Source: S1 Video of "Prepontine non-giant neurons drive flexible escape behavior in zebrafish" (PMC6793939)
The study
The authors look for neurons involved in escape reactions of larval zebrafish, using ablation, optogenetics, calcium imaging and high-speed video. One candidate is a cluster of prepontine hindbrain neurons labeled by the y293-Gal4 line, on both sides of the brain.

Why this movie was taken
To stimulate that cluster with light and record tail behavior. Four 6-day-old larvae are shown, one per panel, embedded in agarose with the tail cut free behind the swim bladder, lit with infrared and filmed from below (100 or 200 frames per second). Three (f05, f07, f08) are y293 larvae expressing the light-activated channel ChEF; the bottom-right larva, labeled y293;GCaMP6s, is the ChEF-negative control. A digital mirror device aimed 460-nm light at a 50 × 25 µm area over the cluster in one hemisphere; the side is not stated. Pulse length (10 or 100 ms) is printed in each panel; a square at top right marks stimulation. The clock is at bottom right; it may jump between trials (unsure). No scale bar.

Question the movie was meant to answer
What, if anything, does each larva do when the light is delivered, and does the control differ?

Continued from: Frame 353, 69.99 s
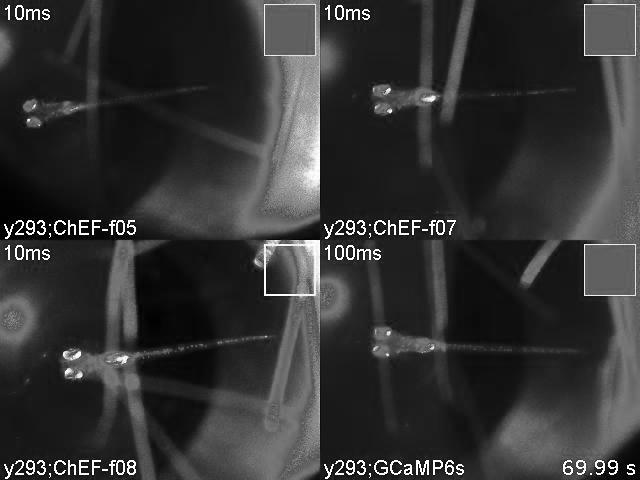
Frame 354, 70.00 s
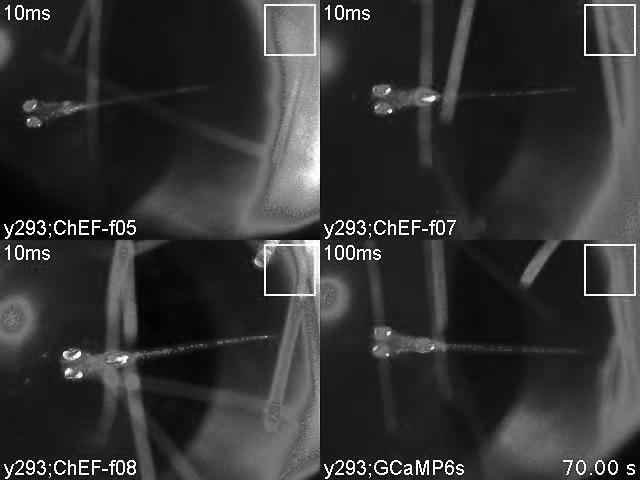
The fourth pulse has ended in f05 and f07, whose squares are empty again by 70.00 s, leaving any command from their y293 neurons to travel through premotor and spinal circuits in darkness. ChEF probably closes over the next tens of milliseconds, yet most earlier movements began 160–330 ms after light onset. If these larvae move that late again, activity must persist or build in neurons downstream of the light, or in the y293 cells themselves. Both tails are still straight, as they were this soon after every earlier pulse.

f08 also rests, and its square is empty at both 69.99 and 70.00 s. The larva's three earlier pulses were each marked for one 10 ms step at x9.99 s, so a pulse at the usual time is unlikely to have been overlooked; it was either not given or not marked. This trial should stay out of f08's response count.

The control's fourth 100 ms exposure ends without movement. Its spinal circuits have stayed visibly quiet throughout every light exposure, leaving only a delayed response open here.

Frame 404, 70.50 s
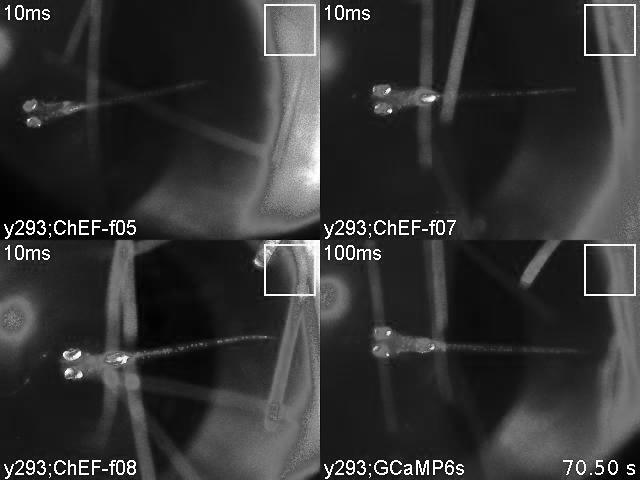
The fourth pulse recruits f05's spinal circuits but not f07's. f05 starts at 70.15 s, about 160 ms after light onset, and curls into a deep C-bend by 70.16 s, toward the same body side as its first-trial bend. Unlike then, a counter-bend to the other side follows by 70.18 s, and the tail unwinds slowly. Strong contraction on one side followed at once by the other resembles an escape, but it comes too late for a direct Mauthner one.

f08 starts at 70.24 s and beats its tail alternately at about 30 Hz, fading to nearly straight by 70.50 s. Its left and right spinal circuits are therefore alternating, as in swimming. No pulse is marked for f08 at any moment of this trial. The timing, 250 ms after the other larvae's pulses, lies within its earlier delays, so an unmarked pulse is possible; otherwise this is a spontaneous bout, a reminder that some earlier swimming could be too.

f07 stays straight and misses again, perhaps through habituation or weaker recruitment. Movement has followed eight of eleven confirmed pulses, against none of four in the control, supporting y293 activation promoting movement without guaranteeing it. Four of the eight were deep bends and four weak swimming. All the deep-bend responses began toward the same body side as far as their first bends could be resolved.

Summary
Hindbrain neurons drive spinal motor circuits, and trunk muscle contracting on one side bends the freed tail. In f05, f07 and f08, light should open ChEF and depolarize y293 neurons directly; firing was not recorded. The control carries no such channel.

All four larvae rested before each of four trials, about 20 s apart. The control was lit at about 9.90–10.00, 29.90–30.00, 49.90–50.00 and 69.90–70.00 s. The ChEF larvae received 10 ms pulses near 9.99, 29.99, 49.99 and 69.99 s, except that no fourth pulse is marked for f08.

All three ChEF larvae moved after the first pulse, f07 and f08 after the second, and f05 and f08 after the third. In the fourth trial f05 moved, as did f08. Four of the eight responses to a marked pulse were deep C-bends (f05 twice, f07 and f08 once each), three of them followed by a bend to the other side. The other four were weak alternating swimming. Movements began about 50–330 ms after light onset. Drive probably passed through premotor neurons with a fluctuating threshold. Every larva was back at rest by the next baseline.

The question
The movie largely answers this. Light is often followed by bending or swimming in ChEF larvae (eight of eleven confirmed pulses), but never in the control (none of four), despite its tenfold longer exposure. The clearest evidence is f05 at 10.06 and 70.16 s, f07 at 30.22 s and f08 at 50.19–50.23 s, against straight tails in baselines such as 9.89 and 29.89 s. The control stays straight throughout.

This supports y293 activation promoting movement, including escape-like bends that come later than direct Mauthner escapes, which begin within about 13 ms in other work (PMC8272403). The control matters because light flashes alone can evoke C-starts after about 183 ms on average (PMC8599482), yet only one control, never seen moving, was tested. The lit side is unknown, so a turn command cannot be assigned to a hemisphere.

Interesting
1. Delays are long and variable: f05 bent about 50 ms after light onset in the first trial, while f08 took about 330 ms in both the first and second. Deep bends began at 50–200 ms and weak swimming at 160–330 ms, so stronger or faster-building drive may produce both the shorter delay and the larger bend. I am fairly sure of the delays, less of the mechanism, with only eight responses. Recordings from y293, Mauthner and spinal motor neurons would locate it.

2. The initial side of deep bends may be consistent. f05 in the first and fourth trials and f08 in the third bent first toward the same body side, as did f07's first clearly seen deep bend in the second; later bends to the other side are counter-movements. Weak bouts alternate. If the same hemisphere was lit in each larva, the cluster may bias turn direction. My confidence is moderate, because the fastest frames are blurred. Lighting left and right clusters alternately in the same larva would test this.

3. f07 responded twice, then missed twice, while f08 moved in every trial, including the one with no marked pulse. This could be habituation, weaker y293 recruitment or chance for f07, and an unmarked pulse or a spontaneous bout for f08; confidence is low. Many trials at varied intervals, with calcium imaging of y293 and downstream neurons, would distinguish these.

